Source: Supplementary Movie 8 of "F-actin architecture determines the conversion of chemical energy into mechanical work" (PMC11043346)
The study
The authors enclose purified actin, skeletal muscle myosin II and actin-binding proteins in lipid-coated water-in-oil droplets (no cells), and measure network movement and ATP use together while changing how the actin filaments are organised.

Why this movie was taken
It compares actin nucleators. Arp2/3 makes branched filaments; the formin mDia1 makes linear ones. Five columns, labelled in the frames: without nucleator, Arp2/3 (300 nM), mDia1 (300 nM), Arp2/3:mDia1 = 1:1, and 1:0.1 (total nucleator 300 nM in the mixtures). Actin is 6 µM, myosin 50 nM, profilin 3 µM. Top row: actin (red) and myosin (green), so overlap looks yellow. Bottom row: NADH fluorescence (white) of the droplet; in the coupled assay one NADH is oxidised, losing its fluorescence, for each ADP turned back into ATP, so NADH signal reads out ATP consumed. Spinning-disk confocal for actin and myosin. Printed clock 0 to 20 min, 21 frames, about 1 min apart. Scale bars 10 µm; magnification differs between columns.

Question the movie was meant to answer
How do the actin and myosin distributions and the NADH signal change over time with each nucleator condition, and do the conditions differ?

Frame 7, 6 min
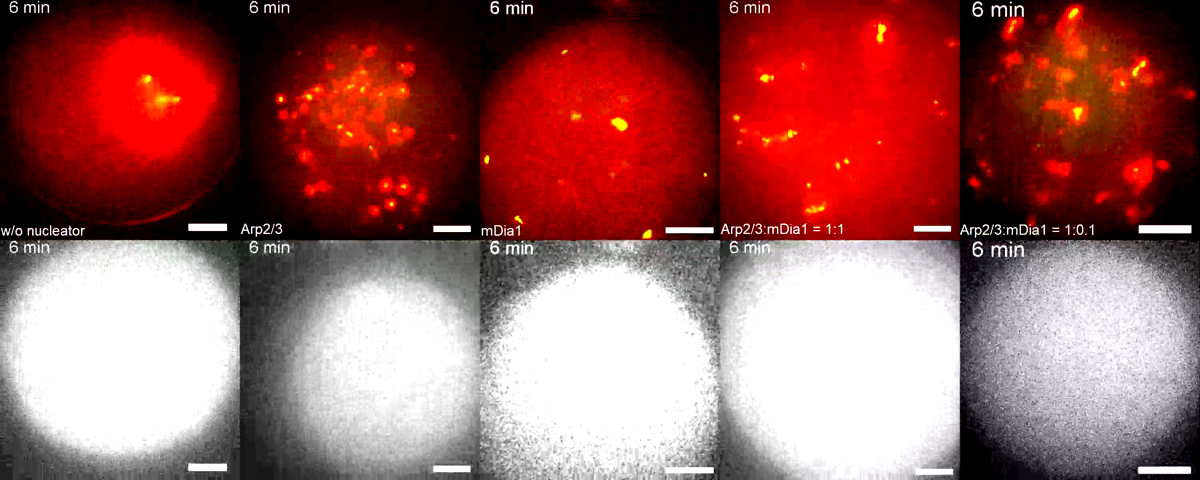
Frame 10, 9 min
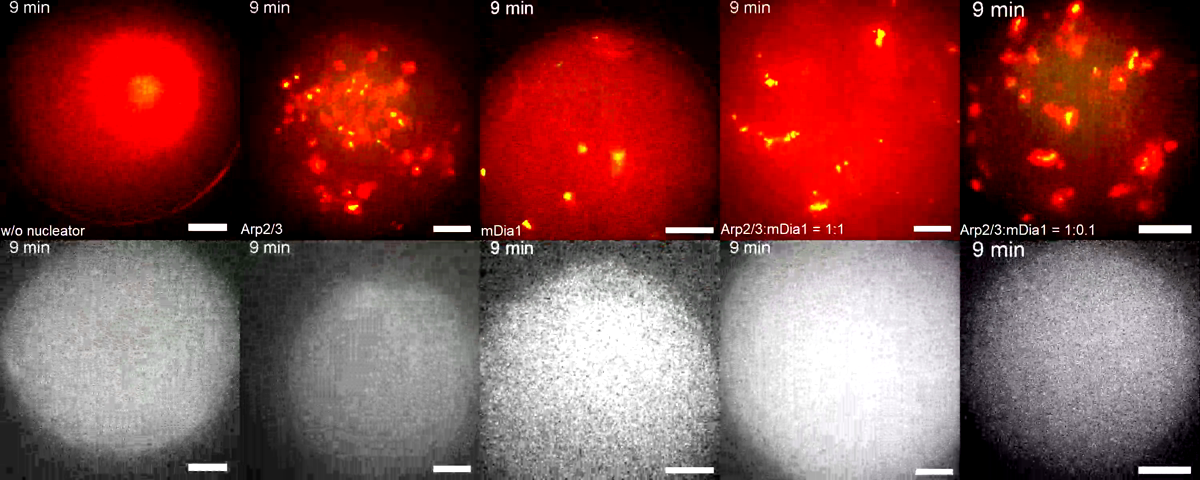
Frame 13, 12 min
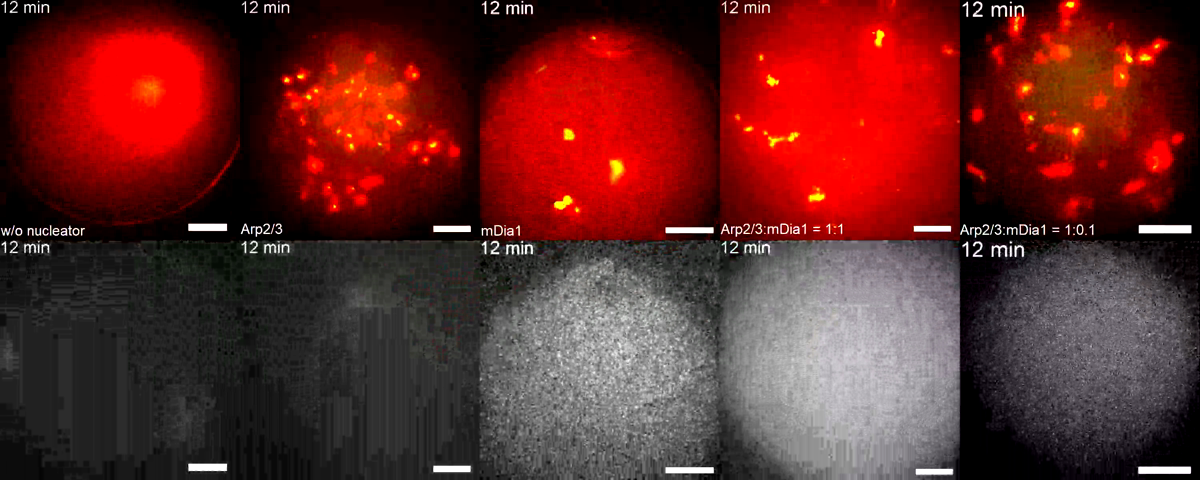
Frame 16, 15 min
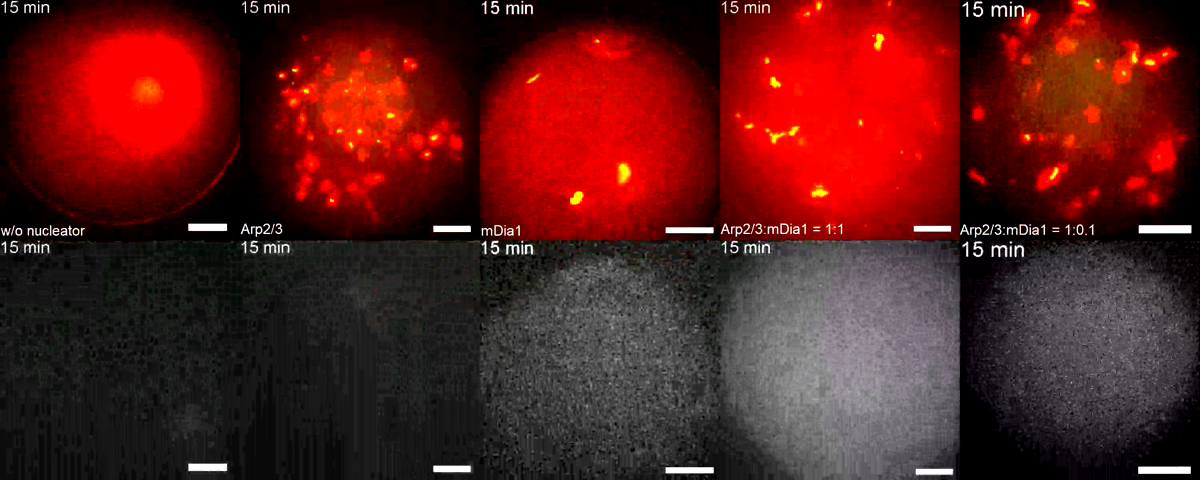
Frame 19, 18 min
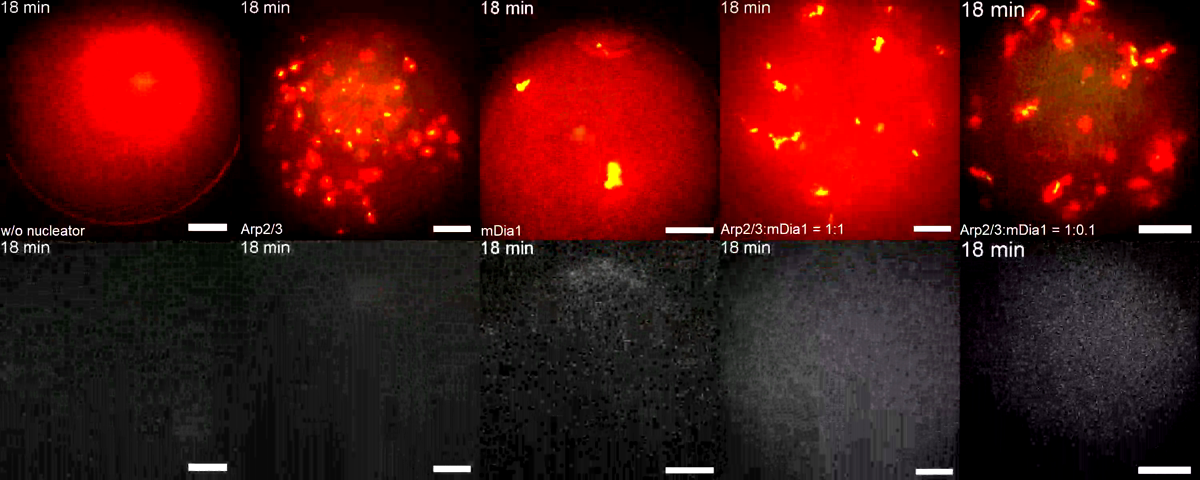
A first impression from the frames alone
NADH-channel glow persists in one edge cap after the rest of the mDia1 droplet has gone dark. Seen: a faint bright spot appears at this edge in the NADH row at about 6 min, and an actin patch appears at the same edge from about 6-8 min. Close-ups at 10-11 min show a darker zone just inside it. By 18-20 min the bulk is near background but a cap-shaped glow remains beside the actin patch. Established: free NADH is small and should even out across a droplet this size within seconds, so a lasting local patch is unlikely to be free NADH in the same compartment. Inference: the cap may be a small satellite droplet that docked and spends its own NADH more slowly, or a condensed protein patch holding bound NADH or autofluorescence. A faint actin-channel spot outside the droplet at 4 min fits an arriving satellite, but is weak evidence. If it is a satellite, it would be a built-in comparison of consumption between compartments.

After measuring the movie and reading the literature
A docked small droplet stays faintly lit
In one of five droplets in this movie, a small body that looks like a neighbouring droplet sticks to the rim at 6-7 min, and a faint glow stays there after the large droplet has gone dark; whether that glow is unspent NADH or fixed background is not settled.

What cannot be known comes first: nothing here shows a membrane, a depth section or the same field without NADH, and the movie is saturated until about 8 min. The cause of the late glow is therefore open.

What is seen is sound, in one event in one of five droplets. A cap at the top rim of the mDia1 droplet outlasts the bulk: 61 grey levels against 20 at matching rim positions at 20 min, clear from 15 min. Its origin is visible too. At 6 min a bright body is outside the droplet in both the actin and NADH rows; at 7 min it is gone and a 13 by 7 µm actin patch with two new puncta sits at the nearest rim and stays. A small droplet that drifted in and docked is the best reading, about 88%. A protein patch grown inside the host would not be outside first; denser actomyosin bodies carry no NADH excess; and the cap is brightest where the actin patch is dimmer (correlation -0.43).

Why it stays lit is less clear. For unspent NADH: from 10 to 15 min the patch loses signal more slowly than controls (rim -6.4 against -9.1 per min; core -6.0 against -13.0), and its core goes from darker to brighter than its surroundings. Against: after subtracting outside background the rim is nearly flat from 17 to 20 min (44, 41, 40, 41), as a fixed background would be, and two other columns end with flat faint spots. A thin body that displaces bright host volume could give the early darkness. I put slow consumption at 40% and fixed background at 45%.

The source has already named the structure: partially coalesced small droplets. Supplementary Fig. 1A shows one, and Fig. 3c prints this droplet with its patch at 10 min, before the cap is exposed. Supplementary Fig. 2F has a starred rate-against-size trend, apparently mDia1, although the reply calls size dependence not significant. The no-myosin figure shows no such cap. Rates are measured inside half the radius, so they should be untouched.

No other movie repeated it, 0 of 5, three of them sampled at only four frames. Joined droplets remaining separate compartments is established in engineered pairs (PMC5570938). What is left is a small unreported detail of an acknowledged side effect: low interest unless repeated with unsaturated, depth-resolved pairs.

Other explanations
1. Condensed protein patch inside the host, holding bound NADH or autofluorescence: about 7%. For: angles of cap and patch overlap. Against: the object is seen outside first; NADH and actin are anti-correlated in depth (-0.43); denser bodies have no NADH excess.
2. Out-of-focus light from a droplet beyond the crop: about 5%. For: the area outside is not black (19 above the cap, 14 at control angles at 20 min). Against: the cap is brighter than the area just outside it, 60 v 19.
3. Host moved or refocused: about 3%. Against: the host outline barely shifts and the object is outside first.
4. Compression or splice artefact: under 3%. Against: both channels, many frames, and the actin patch and dark notch are printed in Fig. 3c at 10 min; the late cap itself is not printed.
5. Fixed background against slow consumption: treated as B1 and B2 in the best explanation, undecided.

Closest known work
PMC11043346 (source, opened): same structure named, and this droplet printed in Fig. 3c. Left over as new: only the late NADH-row cap and its slower decline, in one droplet.
PMC5570938 (opened, a check, passages): adjoining aqueous droplets in lipid-containing oil joined by bilayers; expressed fluorescent protein shows a sharp step at the bilayer and stays in its own droplet. Same: touching droplets can be separate compartments. Differs: engineered pairs, protein rather than NADH, no motors or ATP measurement, no chance docking.
PMC7610947 and PMC9730296: title and opening only, NOT opened; droplet networks needing added channels, and kinetics in separate droplets.
Six searches gave no paper on actomyosin ATP use in a docked pair; this covers open titles and abstracts only.

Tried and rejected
First circle fit poor, its angular profiles unused; refitted in a check. First bleed-through test included the scale bar; redone, no excess. My earlier argument that the cap is still falling at 18-20 min failed once outside background was subtracted, so slow consumption was lowered from 65% to 40%. A true rate ratio was not attempted further: saturation and unknown thickness. Black clipping was checked: at most 8% of pixels near zero at 20 min, so it does not make the rim plateau. Whether the 4-min spot is the docked body is untestable at 1-min spacing.

